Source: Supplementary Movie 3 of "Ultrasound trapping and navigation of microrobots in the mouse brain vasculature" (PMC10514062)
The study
The authors inject fluorescent, gas-filled, lipid-shelled microbubbles (about 1.1–1.4 µm) into the tail vein of C57BL/6J mice. Small piezoelectric transducers glued to the skull beside a cranial window over the somatosensory cortex deliver ultrasound, and the vessels are imaged by two-photon microscopy under isoflurane anaesthesia.

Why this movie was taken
It is one of the in vivo recordings of microbubbles in a brain vessel, here a venule, with ultrasound at 490 kHz and 35 V peak-to-peak. Red is microbubble fluorescence (emission 565 nm). FITC-dextran was also injected according to the methods, but the paper does not say what the green in this movie shows. Single view after a title card; an arrow labelled "Flow" marks the blood flow direction, and circles and text are added by the authors. Captured at 0.74 frames per second (about 1.35 s apart), played at 10; a clock is printed in the frames. Scale bar 30 µm. It is not stated whether ultrasound is on throughout.

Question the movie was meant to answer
How do microbubbles in a brain vessel with flowing blood behave over time during ultrasound, in position, grouping and size?

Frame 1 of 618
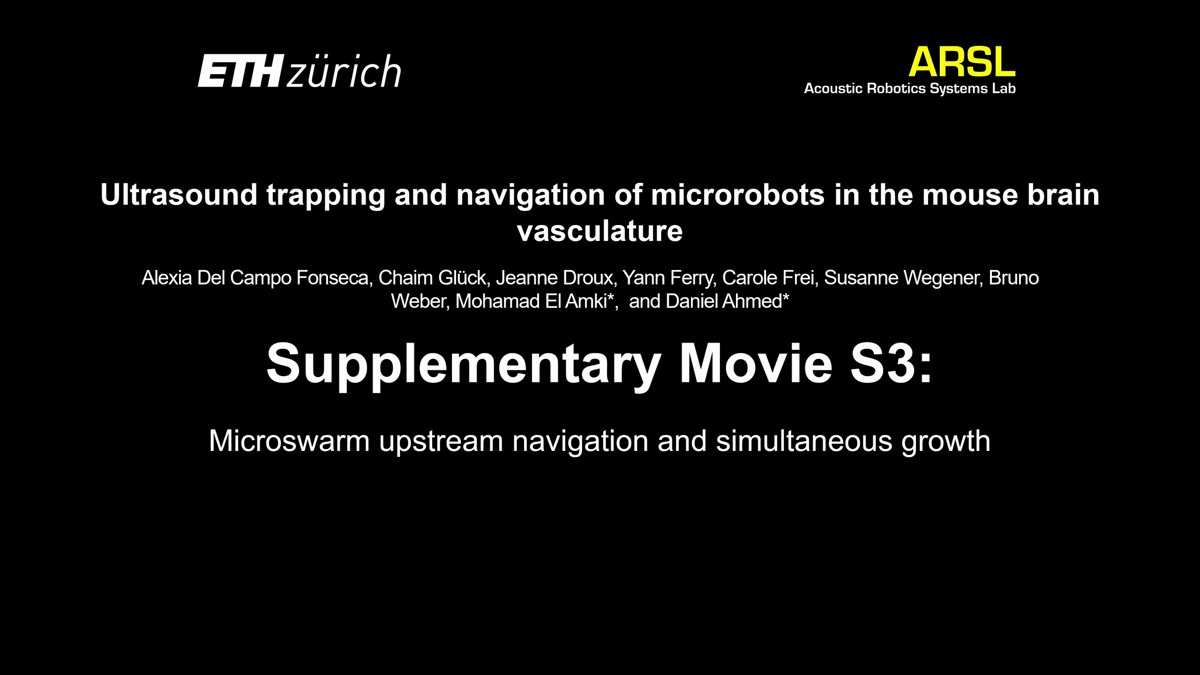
The system is a venule of the mouse somatosensory cortex, a thin-walled vessel that gathers blood from capillaries and returns it toward larger veins. Red cells and plasma are driven through it by the arteriovenous pressure difference, fastest near the axis and slowest beside the endothelium. Into this stream come lipid-shelled gas microbubbles, smaller than red cells, so without ultrasound they should travel with the blood and cross the field within a frame or two at this sampling rate.

The experiment asks whether sound can override that transport. Gas is far more compressible than plasma, so bubbles pulsate in a 490 kHz field. From other work, pulsating bubbles attract one another through secondary radiation forces, while the primary force pushes them along the sound path, often against a vessel wall, where drag is weaker. Clusters held there could capture passing bubbles and perhaps move against the flow.

This opening frame is only a title card, so the state of the vessel, the flow and the bubbles cannot yet be judged. Its wording, upstream navigation with simultaneous growth, is the authors' conclusion. Testing it needs bubble fluorescence that persists, moves against the marked flow and enlarges, as distinct from bubbles merely adhering to endothelium or lodging in stalled blood.

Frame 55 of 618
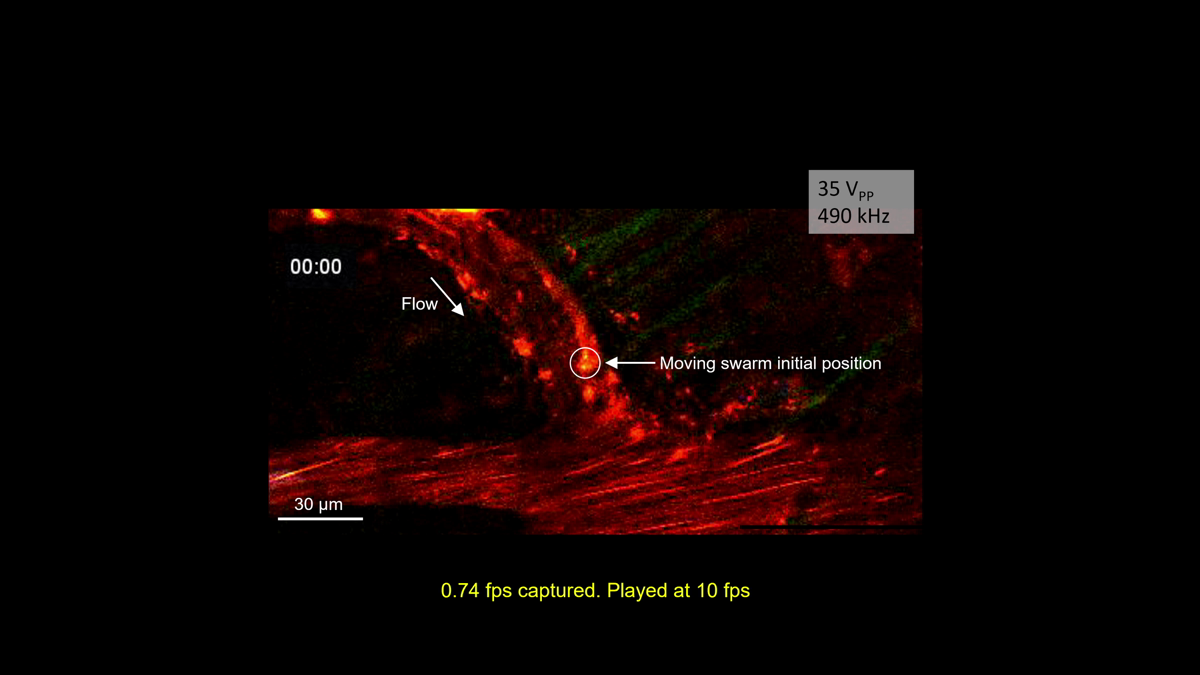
A side venule about 30 µm wide carries blood along the marked flow and appears to open into a larger vessel, probably a collecting vein. Blood in that larger vessel is moving, because its microbubble signal is drawn into long oblique streaks, as expected when bubbles travel while the laser scans. This argues against stalled blood there.

In the side venule, bubble fluorescence instead forms compact patches along both walls, with a dimmer lumen between them. These are probably clusters several bubbles across, sitting where shear flow is slowest. The circled cluster, roughly 5–8 µm, lies against one wall just upstream of the junction. Acoustic attraction and wall-directed force would explain this, but so would adhesion to endothelium or uptake by cells at the wall.

Clock zero gives a starting position only, so no upstream movement or growth is shown yet. The faint fibrous bands outside the vessel may be meningeal collagen.

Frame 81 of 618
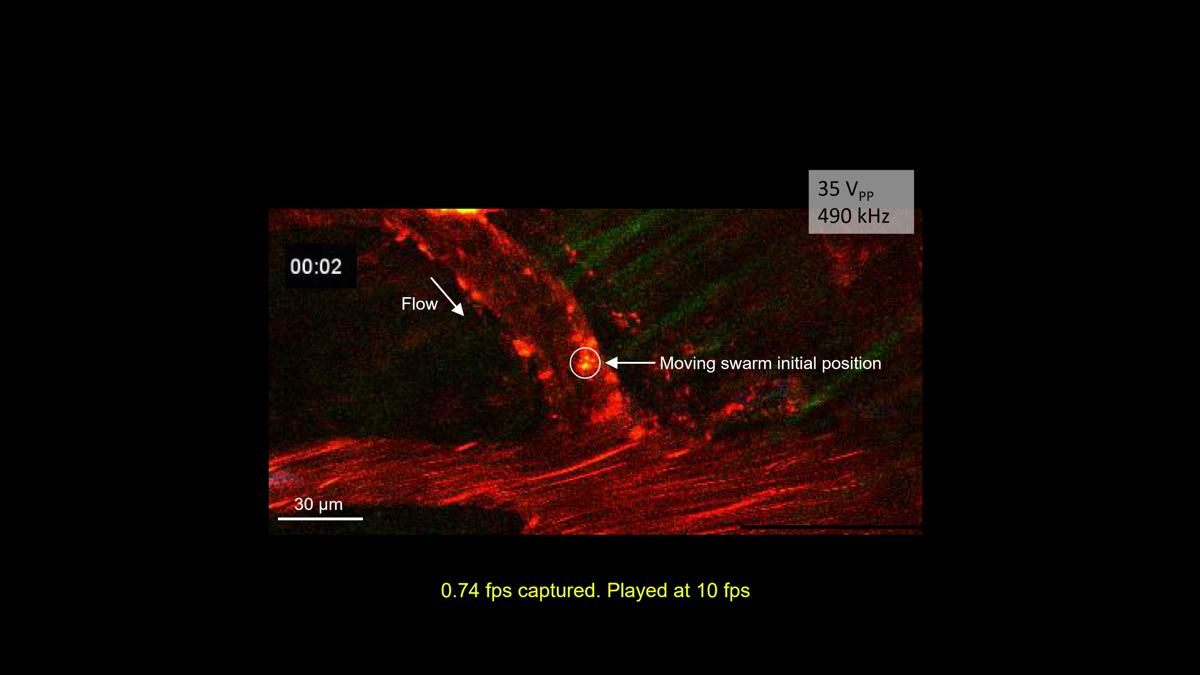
Blood keeps moving while the wall-bound bubbles resist it. In the larger vessel the bubble streaks are redrawn from one capture to the next, showing continuing transport, yet in about 2 s the circled cluster has not left its starting place. Freely carried bubbles in venules this size, which usually flow at hundreds of micrometres per second or more, would already be gone. The low-shear wall layer and some holding force, acoustic or adhesive, must therefore offset drag.

Retention is not uniform. Several patches on the opposite wall stay fixed, whereas bubble signal beside the circled cluster rearranges: the band upstream of it breaks into separate spots, and a small patch just downstream is no longer distinct. Loosely held bubbles may be sliding, regrouping or leaving the focal plane, while fixed patches may be adherent.

The circled cluster looks slightly brighter and grainier, but within frame-to-frame variation, so neither upstream travel nor growth is established yet.

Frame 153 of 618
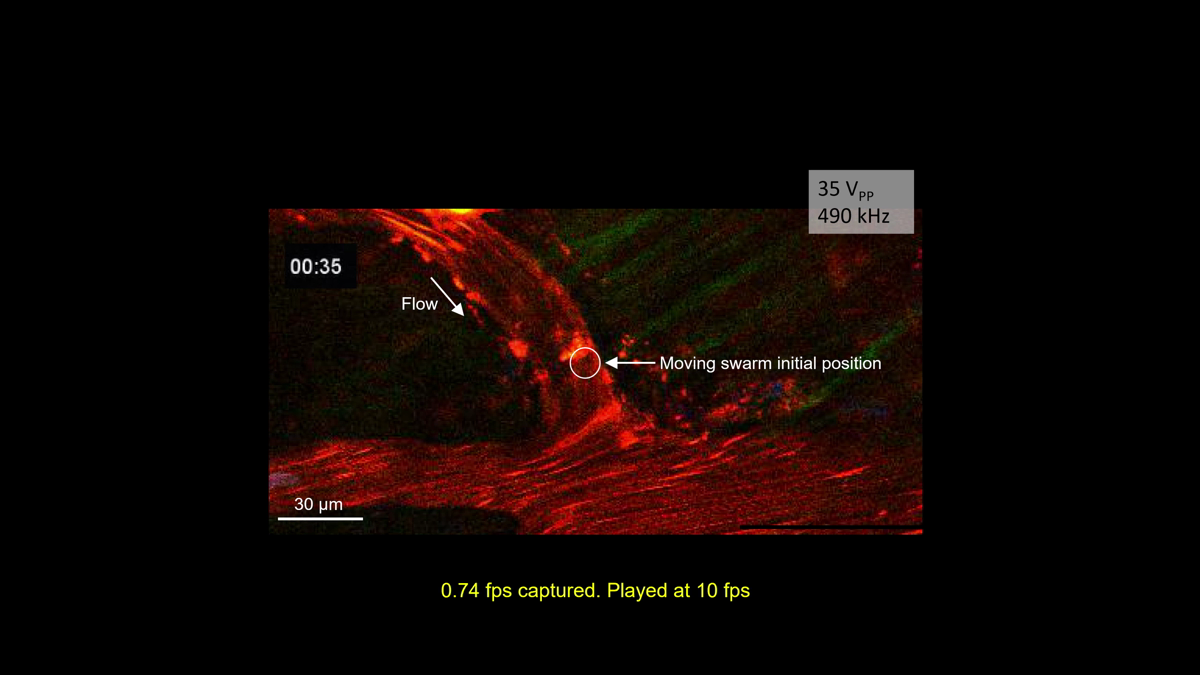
The marked cluster now creeps upstream while blood runs past it. It stays near its starting place for about the first 20 s, then shifts to the circle's upstream edge, roughly 5 µm by 35 s, or at most a few tenths of a micrometre per second. A large patch on the opposite wall holds its position, so tissue drift does not explain the shift.

The side venule itself is flowing: bubble signal in its lumen becomes drawn into streaks that curve through the junction and merge with the larger vessel's stream. Moving against this drag requires a force; acoustic radiation force on a cluster held in the slow wall layer is the likely source. Simple adhesion now fits poorly, although a crawling leukocyte carrying bubbles remains possible.

Retention remains selective, as several smaller patches along the walls and lumen have gone or regrouped. The cluster abuts other wall signal but has not clearly enlarged, so growth is still unproven.

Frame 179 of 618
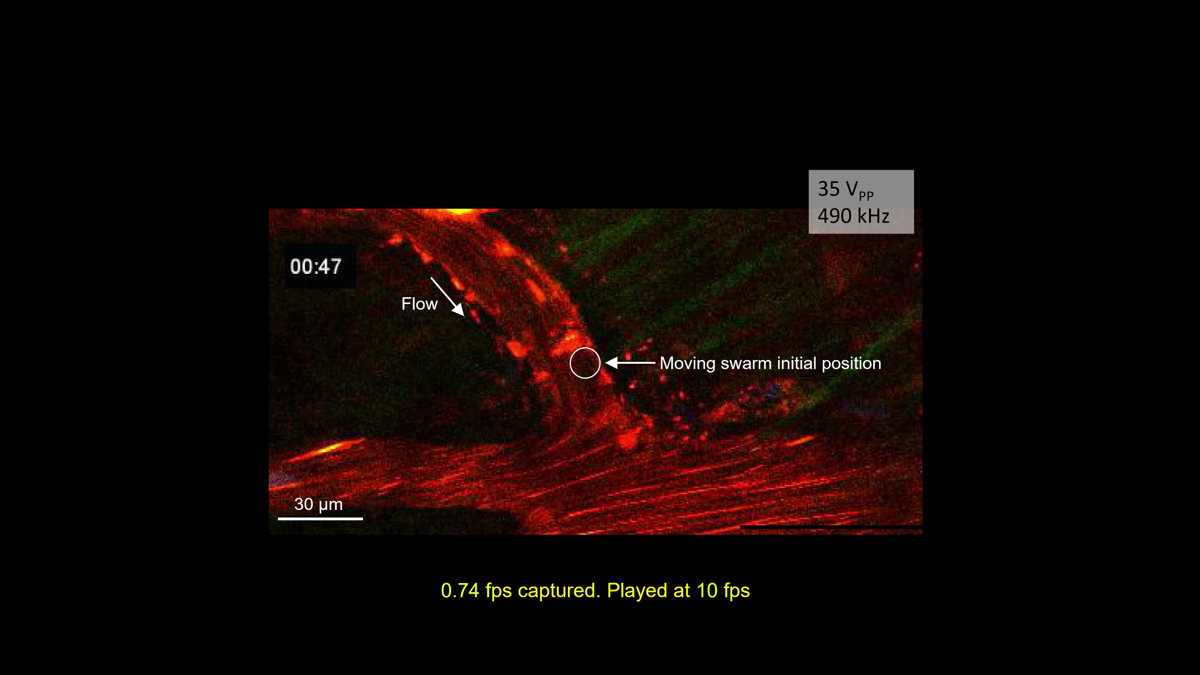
The marked cluster keeps working upstream in small steps while the side venule carries blood past it. It has left the circle, gaining roughly another 3 µm in 12 s, or about 0.2–0.3 µm/s, while the large patch on the opposite wall stays put. Drag is therefore being overcome continually, probably by acoustic force on bubbles in the slow wall layer. Speed alone does not exclude a crawling leukocyte, but direction helps: in other systems T cells can crawl against shear, whereas neutrophils usually do so only when the integrin Mac-1 is blocked [PMC10651737], so a neutrophil carrying bubbles is less likely.

Blood flow delivers bubbles unevenly. Dense signal fills the junction at 37 s and the mid-lumen beside the cluster at 43 s, each largely gone by the next view, so these are passing groups rather than captured ones. Patches along the cluster's wall farther upstream also come and go, unlike the fixed row opposite. From about 38 s, however, one or two spots 2–3 µm across persist just upstream of the cluster, which suggests that a few more bubbles are held close to it.

The cluster now looks broader toward the lumen, perhaps from added bubbles, but its outline varies between captures and no merger is resolved, so growth remains unproven.

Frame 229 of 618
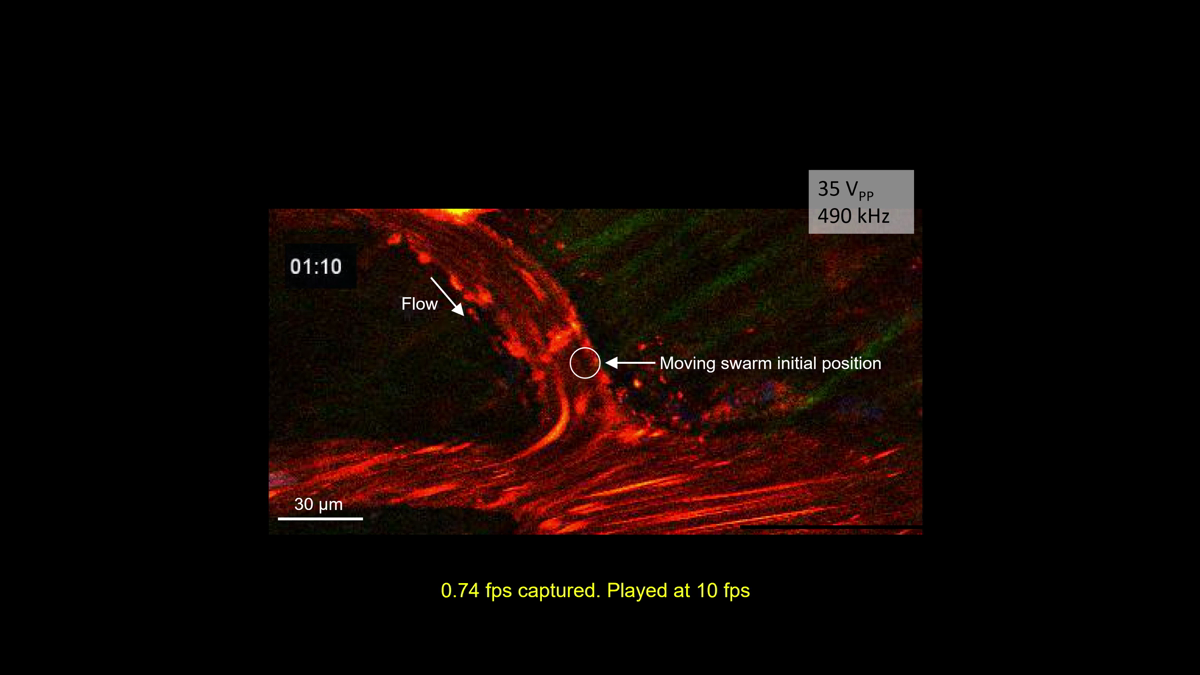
The marked cluster climbs on and then halts against the flow, while it spreads into the lumen. Between 47 and about 60 s it gains roughly another 3 µm along the wall, close to its earlier pace; from about 62 to 70 s it scarcely moves, roughly 12 µm from its start. One or two small spots stay a few micrometres ahead of it and shift upstream as it does, so the advance involves neighbouring bubbles as well as the main body.

The persistently bright area grows from roughly 45–55 µm² in the first 30 s to about 80 µm² by 60–70 s, drawn into an oblique band some 10–16 µm long that reaches from the wall into the lumen. The fixed patch opposite enlarges much less. This is the first reasonable support for growth, though no merger is seen; spreading of the same bubbles or overlap with passing ones could contribute.

Protruding into faster blood raises drag, which may explain the halt. Blood seems to be steered around it: by 66–70 s, bubble streaks converge through the gap between cluster and opposite wall and curve into the larger vessel, leaving a dimmer, probably slow-flow region just downstream. A transient brightening of the fixed patch opposite at 62 s suggests bubbles pausing there, not lasting capture.

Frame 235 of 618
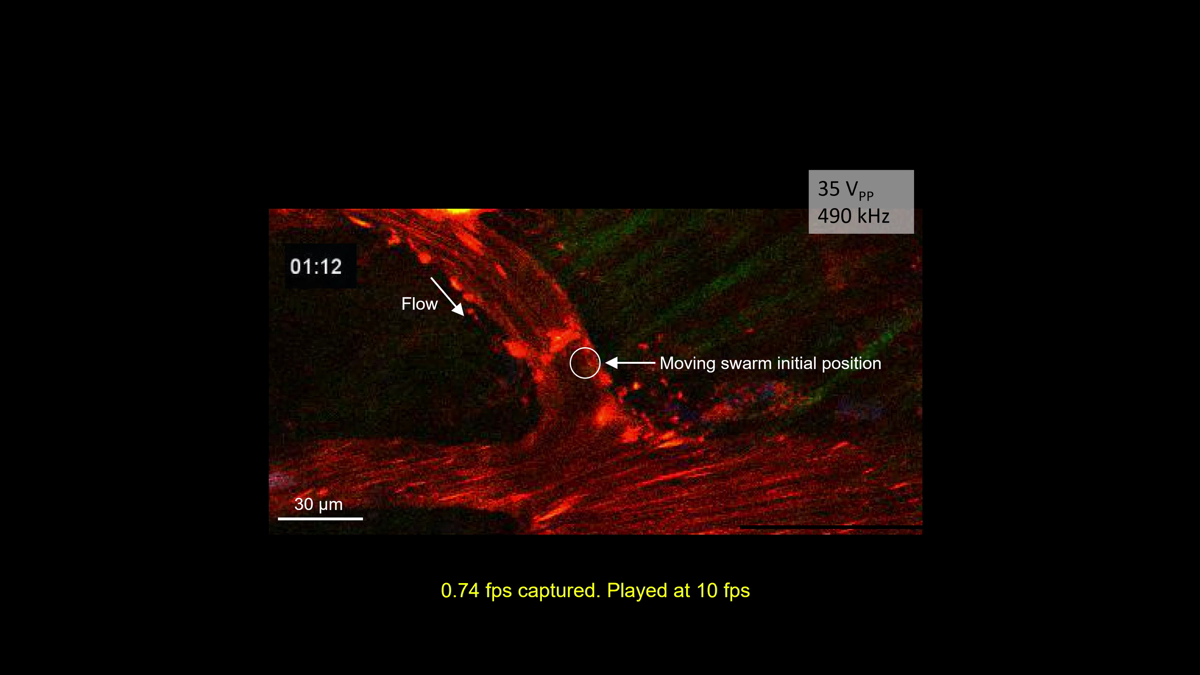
The cluster holds its place while blood in the side venule carries other bubbles past it. Over about 2 s, its oblique band stays just upstream of the circle without measurable advance or enlargement. At 71 s, bubble signal forms a continuous streak roughly 45–50 µm long, running through the gap by the opposite wall and curving into the larger vessel; by 72 s it is gone. This stream was therefore in transit, which supports an open channel beside the cluster and shows that passing close by does not ensure capture. Attraction between pulsating bubbles probably falls off too quickly with distance to beat drag in this faster stream.

The dim lumen downstream at 72 s, with streaks still visible upstream, could reflect a gap in bubble supply or brief retention, but one capture cannot decide. At the junction corner on the cluster's own wall, diffuse signal condenses into a compact patch, perhaps bubbles gathering in sheltered flow; it needs to persist to count as aggregation.

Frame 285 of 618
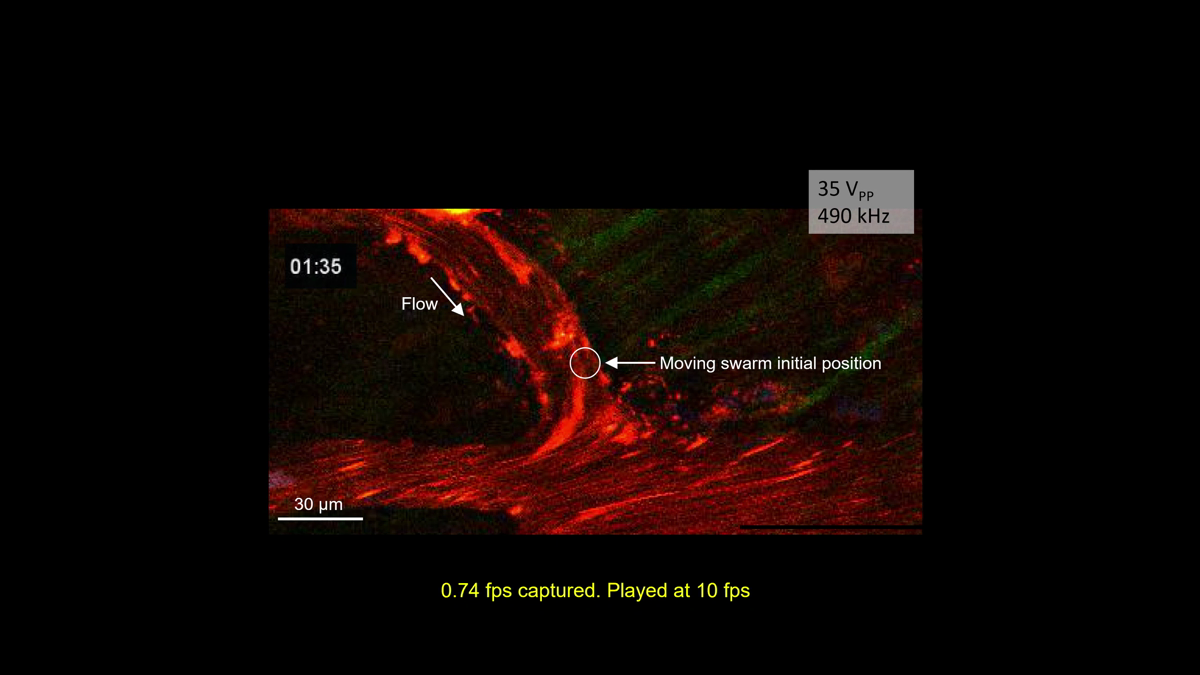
The venule keeps draining past the marked cluster, which now holds station instead of travelling. From 72 to 95 s it stays just upstream of the circle with no net advance beyond its outline variation, alongside the still-fixed patch opposite. Holding force and drag are probably close to balance there, although adhesion could also pin it.

Its shape keeps changing, from an oblique band at 72 and 91 s to a more compact, grainy body at 83 and 95 s. That suggests a loose assembly of bubbles and weakens the earlier case for steady growth.

Blood also delivers bubbles close to it: a bright streak reaches its upstream side at 81 s, yet no lasting enlargement follows. At 95 s a dense stream runs from near its downstream edge into the larger vessel, either bubbles shed from it or bubbles slipping past. This corrects my slow-flow reading, since the dim lumen downstream is perfused at least intermittently. At the junction corner on the cluster's own wall, bubble signal changes outline from view to view but never disappears, and a compact patch at the corner itself stays in place. Bubbles there are retained or continually replaced, probably in sheltered flow.

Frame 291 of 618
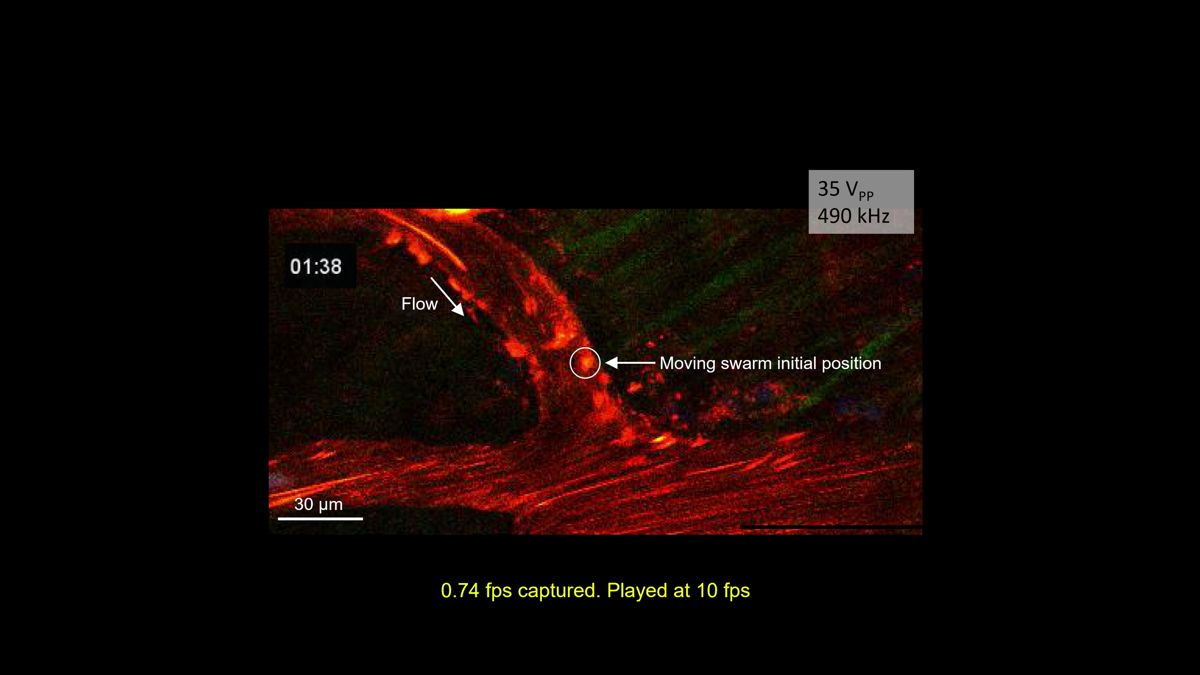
The venule keeps carrying bubbles downstream while the wall beside the marked cluster acquires a second compact bubble group. The circled starting site is empty at 95 and 97 s, but at 98 s holds a bright body about 4 µm across, just downstream of the original cluster, which remains in place. The new group could be a fragment shed from that cluster, passing bubbles that entered the slow wall layer, or bubbles moving up from patches along the same wall near the junction. Sampling every 1.35 s does not reveal its route, and one capture cannot establish retention. If it persists and joins the cluster, it would be direct evidence for growth by aggregation.

The dense stream leaving the cluster's downstream side at 95 s has gone by 97 s, so those bubbles were in transit. At 98 s, a streak over 30 µm long beside the opposite wall upstream confirms that blood still flows past the retained groups. The original cluster shows no measurable advance or lasting enlargement.

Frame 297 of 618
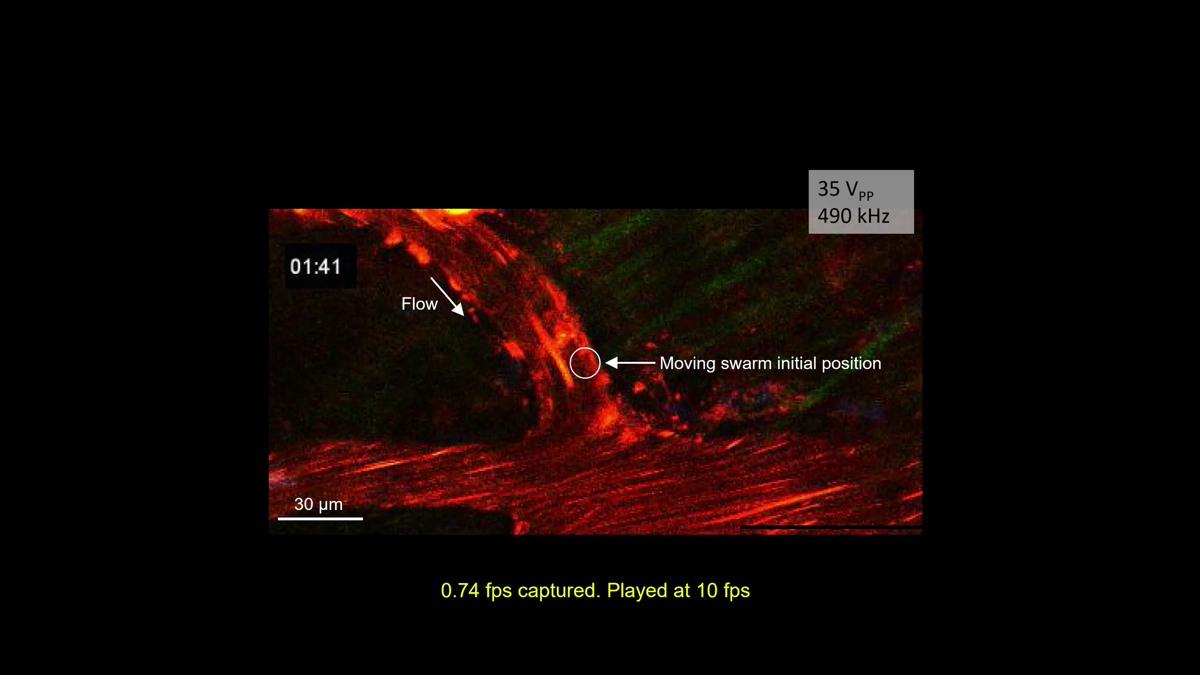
The venule does not keep the second bubble group, so the possible aggregation at the starting site was brief. The bright body there at 98 s is gone by 99 s, and the site is still largely empty at 101 s. The original cluster, just upstream, does not visibly enlarge or brighten as it disappears, so a merger is unlikely. Drag probably carried the group away, although it could have left the focal plane or been a passing group caught mid-scan. An elongated body curving out of the junction at 99 s might be the same bubbles, but its route was not sampled.

The original cluster neither advances nor washes away, even as a bubble streak roughly 25 µm long runs along its lumen side at 101 s. Blood therefore flows within a few micrometres of it, and close passage again brings no clear capture. Bubble signal at the junction corner on the cluster's wall dims at 99 s and brightens again by 101 s without ever vanishing. Bubbles there are probably exchanged at a site of slow, sheltered flow rather than locked into a stable aggregate.

